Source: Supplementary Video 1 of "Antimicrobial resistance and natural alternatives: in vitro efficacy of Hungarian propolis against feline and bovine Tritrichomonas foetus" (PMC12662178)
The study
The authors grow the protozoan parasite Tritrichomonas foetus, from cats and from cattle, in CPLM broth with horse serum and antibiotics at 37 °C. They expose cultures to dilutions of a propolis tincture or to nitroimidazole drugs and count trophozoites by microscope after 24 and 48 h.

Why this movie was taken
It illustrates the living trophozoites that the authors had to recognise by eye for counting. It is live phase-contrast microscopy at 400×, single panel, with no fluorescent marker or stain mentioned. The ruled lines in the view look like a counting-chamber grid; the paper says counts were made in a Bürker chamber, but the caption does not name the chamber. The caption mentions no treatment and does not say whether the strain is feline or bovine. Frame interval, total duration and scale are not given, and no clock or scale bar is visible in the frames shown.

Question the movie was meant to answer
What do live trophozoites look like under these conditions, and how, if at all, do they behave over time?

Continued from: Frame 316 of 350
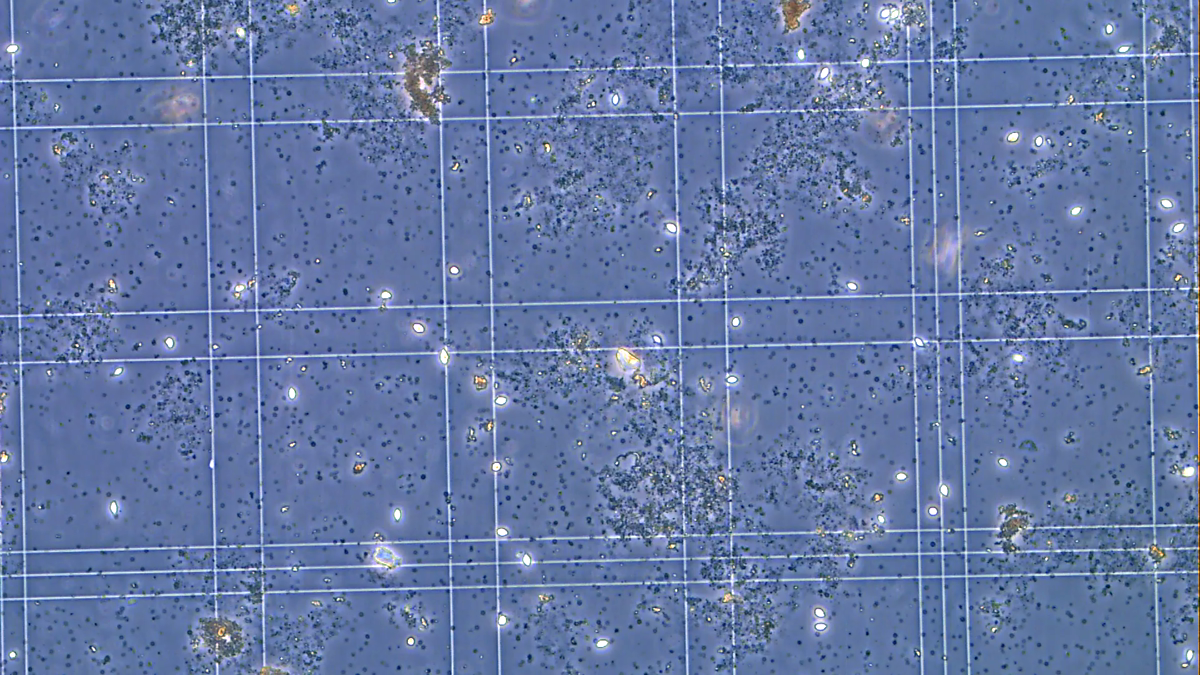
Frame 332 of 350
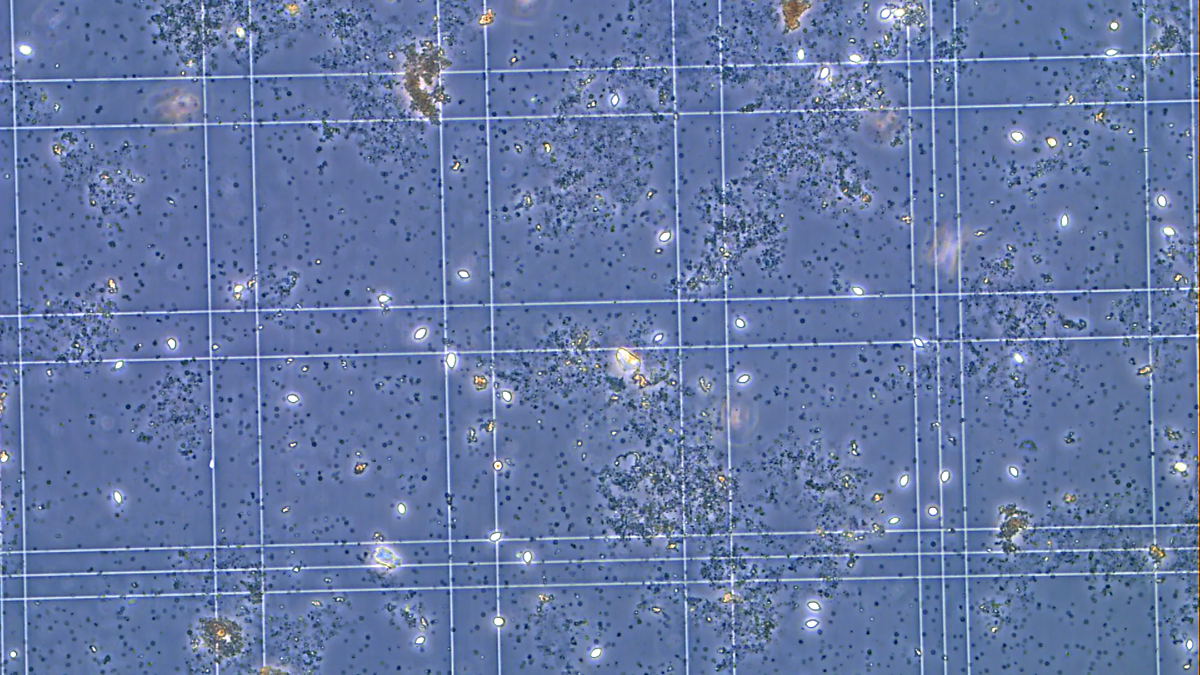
The trophozoites keep swimming with a rocking motion, and one shows it clearly. At the upper right, a spindle goes from oblique to flat, tips slightly the other way, then swings back through oblique to upright while advancing about a body length. Reversals of this kind fit a stiff, axostyle-supported body rocked by uneven flagellar thrust, though neither structure is resolved.

A spindle left of centre behaves differently. It has been drifting beside loose debris without rocking, and it now shows as a circle with a dark centre and keeps that outline. A slow tip end-on or rounding up could explain this, so it may not be swimming.

The former neighbour of the persistent round cell moves about another body length away, confirming that their long contact was reversible. The round cell still neither shifts nor opens out, so anchorage, rest or a pseudocyst remain possible.

The pair at the bottom shifts together by about half a length, but a clearer gap opens between its members, which favours loose association over firm adhesion. Just below the upper-right grid line, two neighbours also part further. The slow cell among the granules keeps rocking without advancing.

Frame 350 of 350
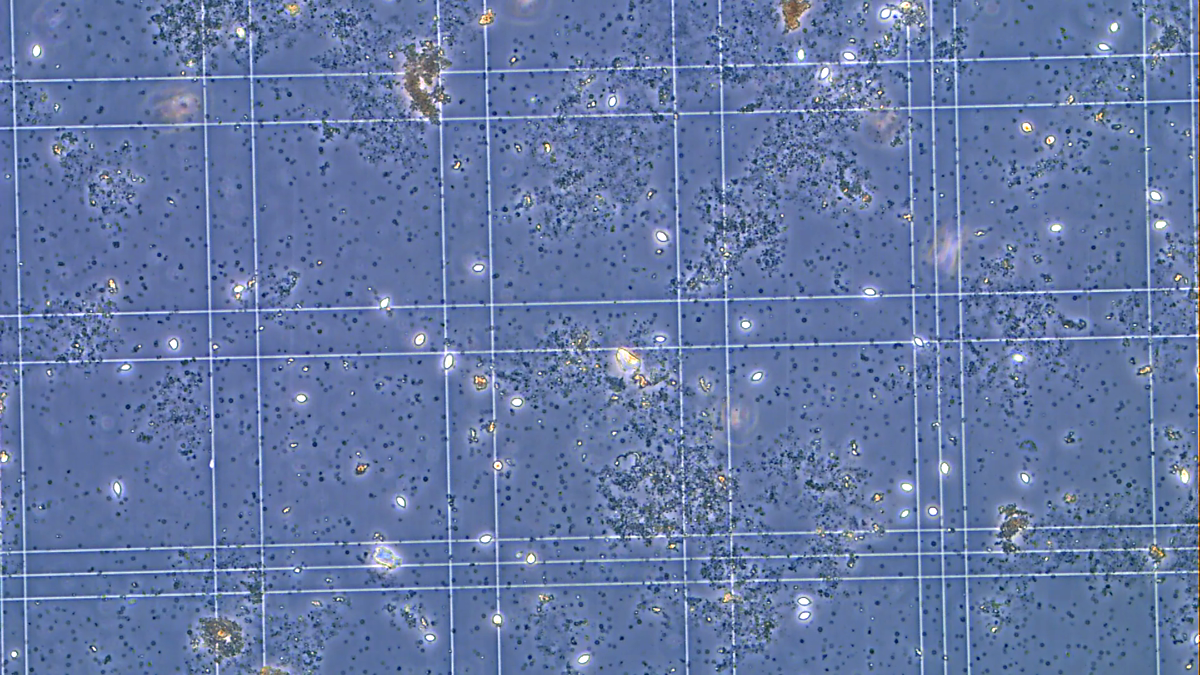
The trophozoites are still swimming and rocking as the recording ends, with no sign of a general slowdown. At the upper right, the spindle that had been rocking turns from upright to nearly flat, with smaller reversals, while advancing about two thirds of a body length. At the right edge, one of a pair turns flat and then steep as its neighbour tilts out of step. Others cover up to about a body length in mixed directions past fixed clumps, consistent with independently beating, unresolved flagella.

The pair at the bottom draws together again, so the gap noted last time was not a lasting separation; weak adhesion or overlap remains possible. The persistent round cell never shifts or opens out, and its state stays unresolved. The drifting cell left of centre also stays circular, so it too may be inactive or rounded up.

Overall, travel on independent headings, much faster than the creep of loose granules, and repeated end-on turning identify most of these bodies as living trophozoites. I saw no completed division, and most contacts proved reversible. Without a time scale or untreated comparison, the movie cannot give swimming speed or show a drug effect.

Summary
*Tritrichomonas foetus* is known to swim with three anterior flagella and a recurrent flagellum along an undulating membrane, while an axostyle stiffens the body. Here most probable trophozoites moved and turned from frame 1 to frame 350 without slowing; real times are unknown. Several went from spindle to circle and back (frames 20–53, 142, 232, 282), best explained by stiff bodies tipping end-on. Close contacts were mostly reversible: a central pair met by frame 91 and parted by 109, and a longer-lasting pair loosened by 216. One round cell at the lower right never moved, even while a neighbour slid around it (267–316). No division was seen.

A weak current also runs through the chamber. The clumps stay fixed, but loose granules all over the field stream around them, mostly toward the right, by about 10 µm per 100 frames if the grid is a Bürker chamber. The swimming cells typically make about 40 µm net in the same time, and in nearly half of the stretches measured they travel against the local drift. The current therefore adds little to most cells' travel.

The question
The movie largely answers this. It shows appearance: bright, haloed spindles and ovals, roughly 15 µm long on the Bürker scale, which fits the grid's line spacing, and which look circular when probably end-on (frames 1, 53, 142, 282). It also shows behaviour: slow travel on independent headings, rocking that often reverses within about 10–30 frames, end-on turns and temporary contacts. Upstream travel, and a pair swimming head-on toward each other (71–91), make active swimming secure for most cells. It is not secure for every body: at least one spindle only drifts. Flagella and undulating membranes are unresolved, so species identity rests on the source. Speed in real time, strain and treatment effects cannot be judged.

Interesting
1. Being stationary does not mean being dead, and moving does not prove being alive. A cell among granules in the right half never leaves its place yet rocks throughout, while a spindle left of centre moves about three body lengths alongside loose debris with little turning and ends as a lasting dark-centred circle (320–350). I am sure of both movements, less sure of what they mean. A membrane-integrity dye such as propidium iodide, already used on this species (PMC10668592), combined with tracking, would test whether rocking is the better sign of life when counting.

2. The lower-right round cell keeps its place and outline throughout. It could be attached, damaged, a pseudocyst with internalised flagella, or a true cyst, a form now reported in *T. foetus* under nutritional stress or alkaline conditions (PMC13332039); it might even not be a trichomonad. Its immobility is certain; its state is not. Tubulin and cyst-wall staining would help to separate these.

3. Contacts differ in kind. The central pair is brief and the left-of-centre pair lasts from about frames 126 to 216, whereas another cell left of centre keeps a cluster of granules against it throughout, and the cluster turns with the cell. Debris may therefore stick to these cells more firmly than they stick to each other, though overlap at different depths could mimic the cell contacts. Three-dimensional tracking, compared with simulated independent swimmers and with clean medium, would test it.

